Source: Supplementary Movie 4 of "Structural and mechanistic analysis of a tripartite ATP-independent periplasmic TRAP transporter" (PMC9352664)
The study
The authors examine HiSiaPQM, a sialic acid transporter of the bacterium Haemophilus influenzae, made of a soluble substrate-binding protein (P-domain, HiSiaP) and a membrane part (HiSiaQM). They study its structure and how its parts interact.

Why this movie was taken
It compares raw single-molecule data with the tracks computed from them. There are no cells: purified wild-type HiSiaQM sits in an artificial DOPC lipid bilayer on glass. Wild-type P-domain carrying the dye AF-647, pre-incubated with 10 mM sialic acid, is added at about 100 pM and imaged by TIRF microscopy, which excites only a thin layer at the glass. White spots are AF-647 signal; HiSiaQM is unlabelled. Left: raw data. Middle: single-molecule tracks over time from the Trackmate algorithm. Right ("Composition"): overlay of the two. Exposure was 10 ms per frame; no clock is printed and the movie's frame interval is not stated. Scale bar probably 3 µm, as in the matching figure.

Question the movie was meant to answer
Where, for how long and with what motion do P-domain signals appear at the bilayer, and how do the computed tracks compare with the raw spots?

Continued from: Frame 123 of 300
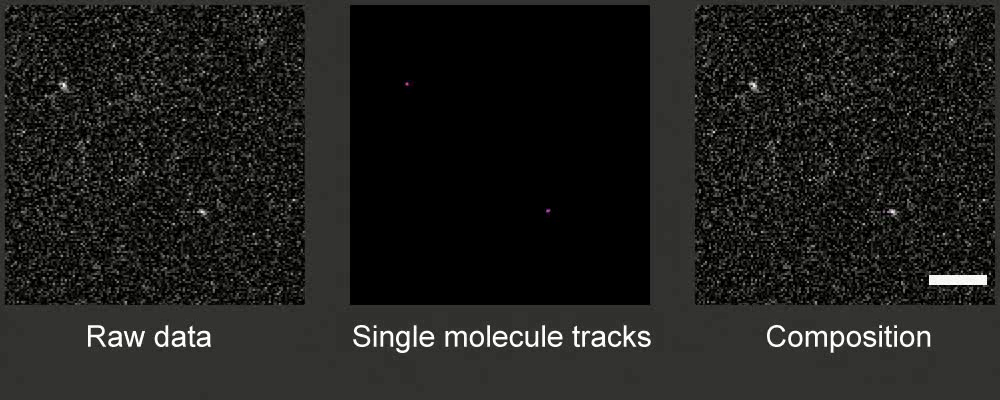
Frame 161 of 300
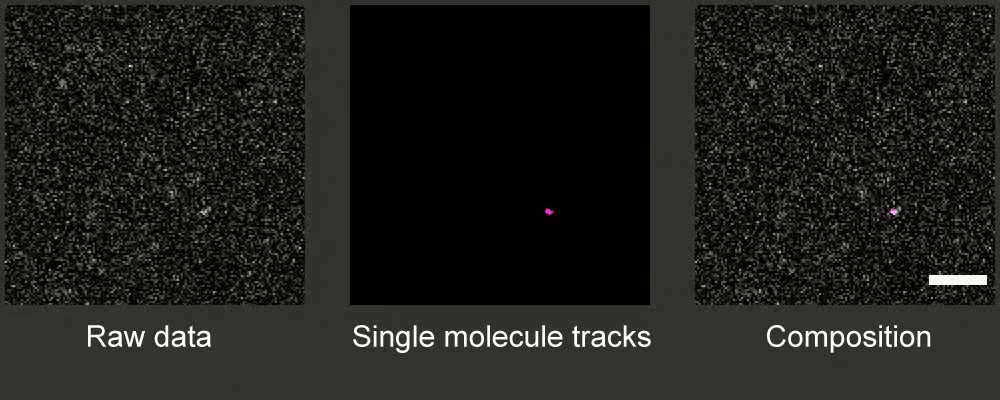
The lower-middle P-domain remains anchored while the other sites fall quiet, leaving it the only tracked molecule. Its signal is present at every sampled time within about 0.2–0.25 µm, and its small track only thickens, with no outward drift. If the track is unbroken, it covers about 38 frames, near 0.4 s at 10 ms spacing. That fits one long-held P-domain on a pinned carrier or fixed site; repeated rebinding remains possible.

The upper-left site loses its signal and track by frame 136, is bright again at 148, then dims, always in place. Its missing track therefore does not prove that the site is empty. Near the upper right edge, a P-domain is tracked on and off until 148, then fades.

At frame 142, two P-domains sit about 1.3 µm apart near the bottom edge, but only one is tracked, and its neighbour soon disappears. The tracked one nearly vanishes at 148, then is bright and tracked again at the same place at 149–150. A dark spell of one frame is best explained by blinking or quick rebinding. At frame 159 another P-domain, about 2.8 µm from the anchored one, is bright for one exposure and is never tracked. Weak, broad signals 1–2 µm from the anchored molecule also stay untracked; some may be mobile protein.

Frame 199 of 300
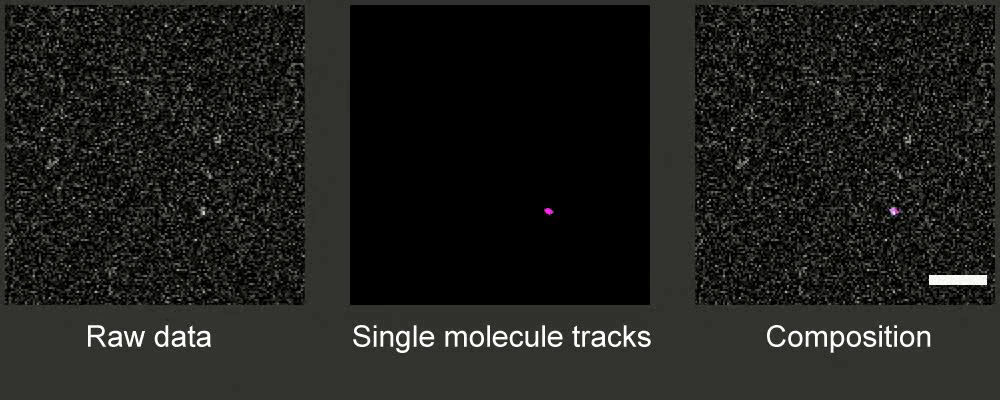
The lower-middle P-domain stays at its site but goes dark for about one exposure. It is tracked to frame 185 and is brightest near 180. At frame 186 its signal is almost gone and it has no track, and both are back by 187 within about 0.2 µm. AF-647 blinking is the simplest reading, though release and rebinding at a fixed site remain possible. The returning track is already about as large as before, so the algorithm probably bridged the dark gap, and its length cannot be read as unbroken occupancy by one molecule.

Elsewhere P-domain makes only short visits, several at places used before. The upper-left site is tracked at frames 164–165 and quiet by 174. A lower-left molecule stays from 169 to 171. At 174–176 one sits at the left edge, where another stayed at 76–79. Two more, near the bottom and right edges, are bright at 180 and largely lost by 186; the bottom one is tracked at 176–182, the right one never. By 199, weak untracked signals lie about 2 and 4 µm from the anchored molecule and in the left half. The 4 µm one sits where the brightest early molecule was held.

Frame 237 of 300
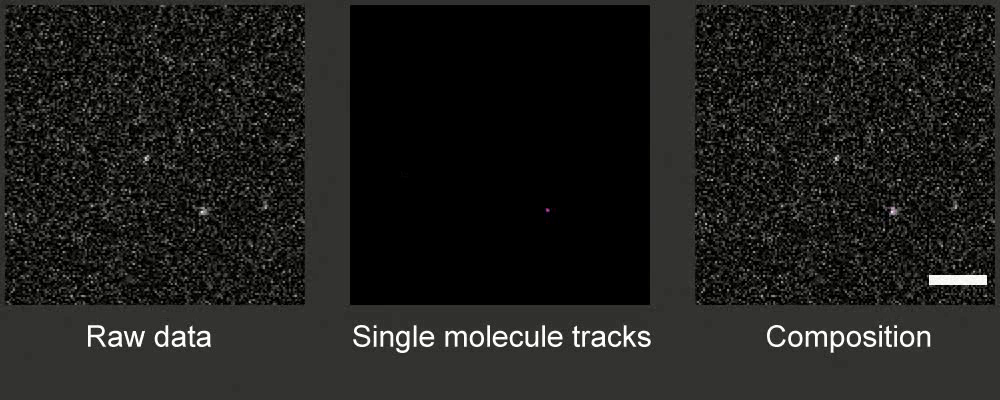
The lower-middle P-domain site empties or goes dark for five frames, then is active again at the same place. AF-647 signal is visible to frame 225, absent from 226 to 230, and back at 231 within about 0.2 µm. The accumulated track ends with the signal, and only a point-like track follows from 232. Here the split in the track follows a real dark spell, roughly 50 ms if frames are 10 ms apart, which may be one blinking molecule or a second one docking. With signal at this site since about frame 40, activity spans roughly 2 s on the same assumption.

Other sites are also reused. Signal at the place of the brightest early molecule, nearly 4 µm away, stays weak to about 207, brightens at 208, is tracked at 209–212 and gone by 213. A bright P-domain near the top is seen from 205 to 208. Another, near the upper left corner, is very bright from about 212 to 216, at a place occupied in the first frames. Both gain tracks only one frame or so after they appear. A left-half molecule stays from 221 to 224, close to the two-frame visitor of frames 8–9. Two untracked signals are present by 237.

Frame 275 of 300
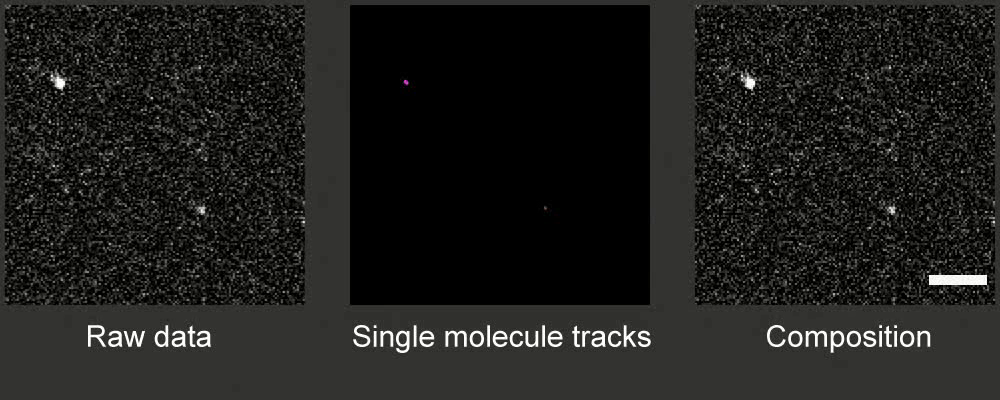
P-domain signal at the upper-left site rises in steps. A faint AF-647 signal is there by frame 250 and tracked by 256. At frame 259 it nearly triples within one frame, and its centre shifts by about 0.15 µm. It then falls back to roughly half and is at the high level again by about 270–275, when it outshines every other signal in the field. A jump in brightness with a shift in position suits a second P-domain landing beside the first, on neighbouring HiSiaQM or at a shared defect. One dye leaving a dim state would explain the brightness but not the shift. The track only marks position, so it would count this site as one molecule.

The lower-middle site holds signal at most times, but dim spells near 256 and 270 interrupt its track, and by 275 only a fresh faint point marks a clear spot. Elsewhere, P-domain returns right of centre to the place of the brightest early molecule, held from 243 to 251 and tracked from 244. A neighbour about 2 µm away is visible alongside it at 250, so they are separate molecules. Shorter visits occur near the upper left corner at 240–242 and, at another used site, at 264–265.

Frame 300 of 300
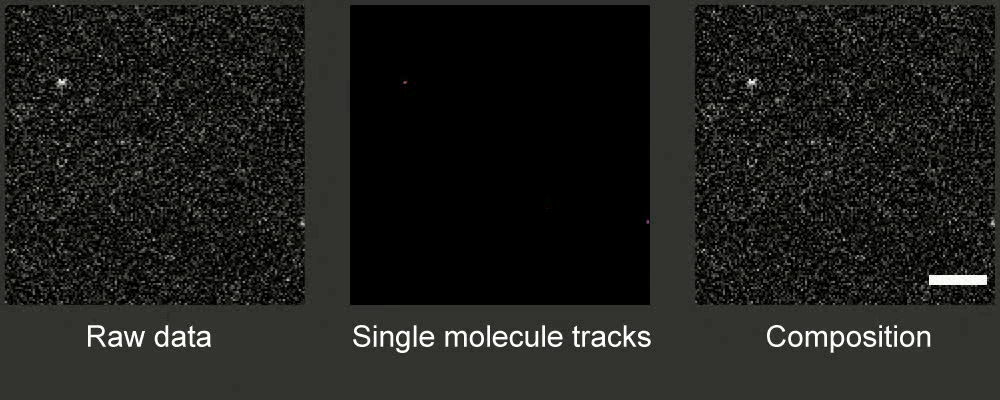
P-domain activity at the upper-left site switches between levels rather than accumulating steadily. Its AF-647 signal halves at about frame 277, stays near that lower level through 287, returns to the high level at 288–289 and 292–294, nearly vanishes at 295–296, is high again at 297–298 and lower at 300. The two levels differ about twofold, which suits two labelled P-domains held close together, each blinking or exchanging. Repeated docking on HiSiaQM or a defect could look the same. The centre keeps its new place, so the early molecule's exact position is not restored.

The lower-middle site dims by 283 and then shows two spots side by side, about 0.6 µm apart, at frames 285–291. A second P-domain probably sits beside the first. One weak signal remains at 296–297, and none is clear at 300. That could be release, bleaching or another dark period.

At the right edge, a probable new arrival is faint at 283, bright at 292 and 296, and weaker at 300, yet has no visible track at 296. Tracks therefore report position well but residence poorly. They cannot show that any one spot is held by HiSiaQM; that case rests on the nearly empty companion bilayer without it.

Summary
HiSiaP captures sialic acid and delivers it to HiSiaQM. Here ligand-loaded, AF-647-labelled P-domain meets a bilayer containing unlabelled HiSiaQM, and molecules held at the surface appear as spots. About fifteen were present at frame 1. Most stayed in place while others came and went within a few frames (about 20–60 ms if frames are 10 ms apart). Tracks fell from fifteen at about frame 12 to twelve at frame 14, eight at 37 and two at 123. Later arrivals, such as those by frame 81 and at 106–110, did not restore the starting density, but many came to places used before.

One lower-middle signal wandered over 0.5–0.7 µm during frames 28–37, then was nearly fixed from frame 40, creeping only about 0.5 µm in total by frame 296. It had dark spells, the longest at 226–230. An upper-left site repeatedly went dark and returned, jumped in brightness at frame 259 with a shift of about 0.15 µm, then switched between two levels to the end. Release, bleaching and blinking could each end a signal; which did so is mostly undetermined.

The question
The movie answers partly. Where: P-domain is scattered over the field, with several sites used repeatedly; about a third of tracked visits began within 0.2 µm of an earlier one, far more than random landing would give. How long: from a single frame to site activity over roughly 250 frames, but blinking, bleaching and gaps prevent true residence times. Motion: mostly immobile; the best mobile case is at frames 28–37. In a companion recording, nanobody-labelled HiSiaQM also stays largely in place, which fits an immobile carrier. Tracks match brighter spots well, but miss dim or one-frame ones (159), start late (40–42), bridge a dark frame (186), break at a five-frame gap (226–230) and probably join separate molecules (21, 76–81). The group's later work used links up to 1 µm and gaps up to two frames [PMC10774421]; similar settings would explain this. The companion bilayer without HiSiaQM shows under one spot per frame, against about fourteen here at the start, as does one where a nanobody against HiSiaQM was added. HiSiaQM therefore probably holds most spots, though not provably each one.

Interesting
1. Surface-held P-domain falls from about fifteen to a few and stays low. The starting population may be long-held protein that bleaches, leaving only slow new arrivals; the companion recording without sialic acid falls in a similar way. The decline is clear; the cause is moderately likely. Vary laser power, or pause illumination and look for recovery.

2. P-domain returns to the same places after long dark spells: right of centre at frames 1–25, 208–212 and 243–251; the left half at 41–45 and 75–82; the left edge at 76–79 and 174–176. These may be HiSiaQM molecules or clusters that capture P-domain again, sticky defects, or dyes dark for long. Reuse is sure; the identity is not. Label HiSiaQM in a second colour and chase with unlabelled P-domain.

3. The lower-middle P-domain apparently moves, becomes fixed around frame 40, then creeps about 0.5 µm while other spots keep still. A HiSiaQM carrier may be pinned loosely by glass, perhaps because its extramembrane parts touch the support. Confidence is low: this is one dim case, and replacement by neighbouring molecules is possible, as two spots lie side by side at 285–291. Track labelled HiSiaQM on cushioned bilayers, with many more molecules.

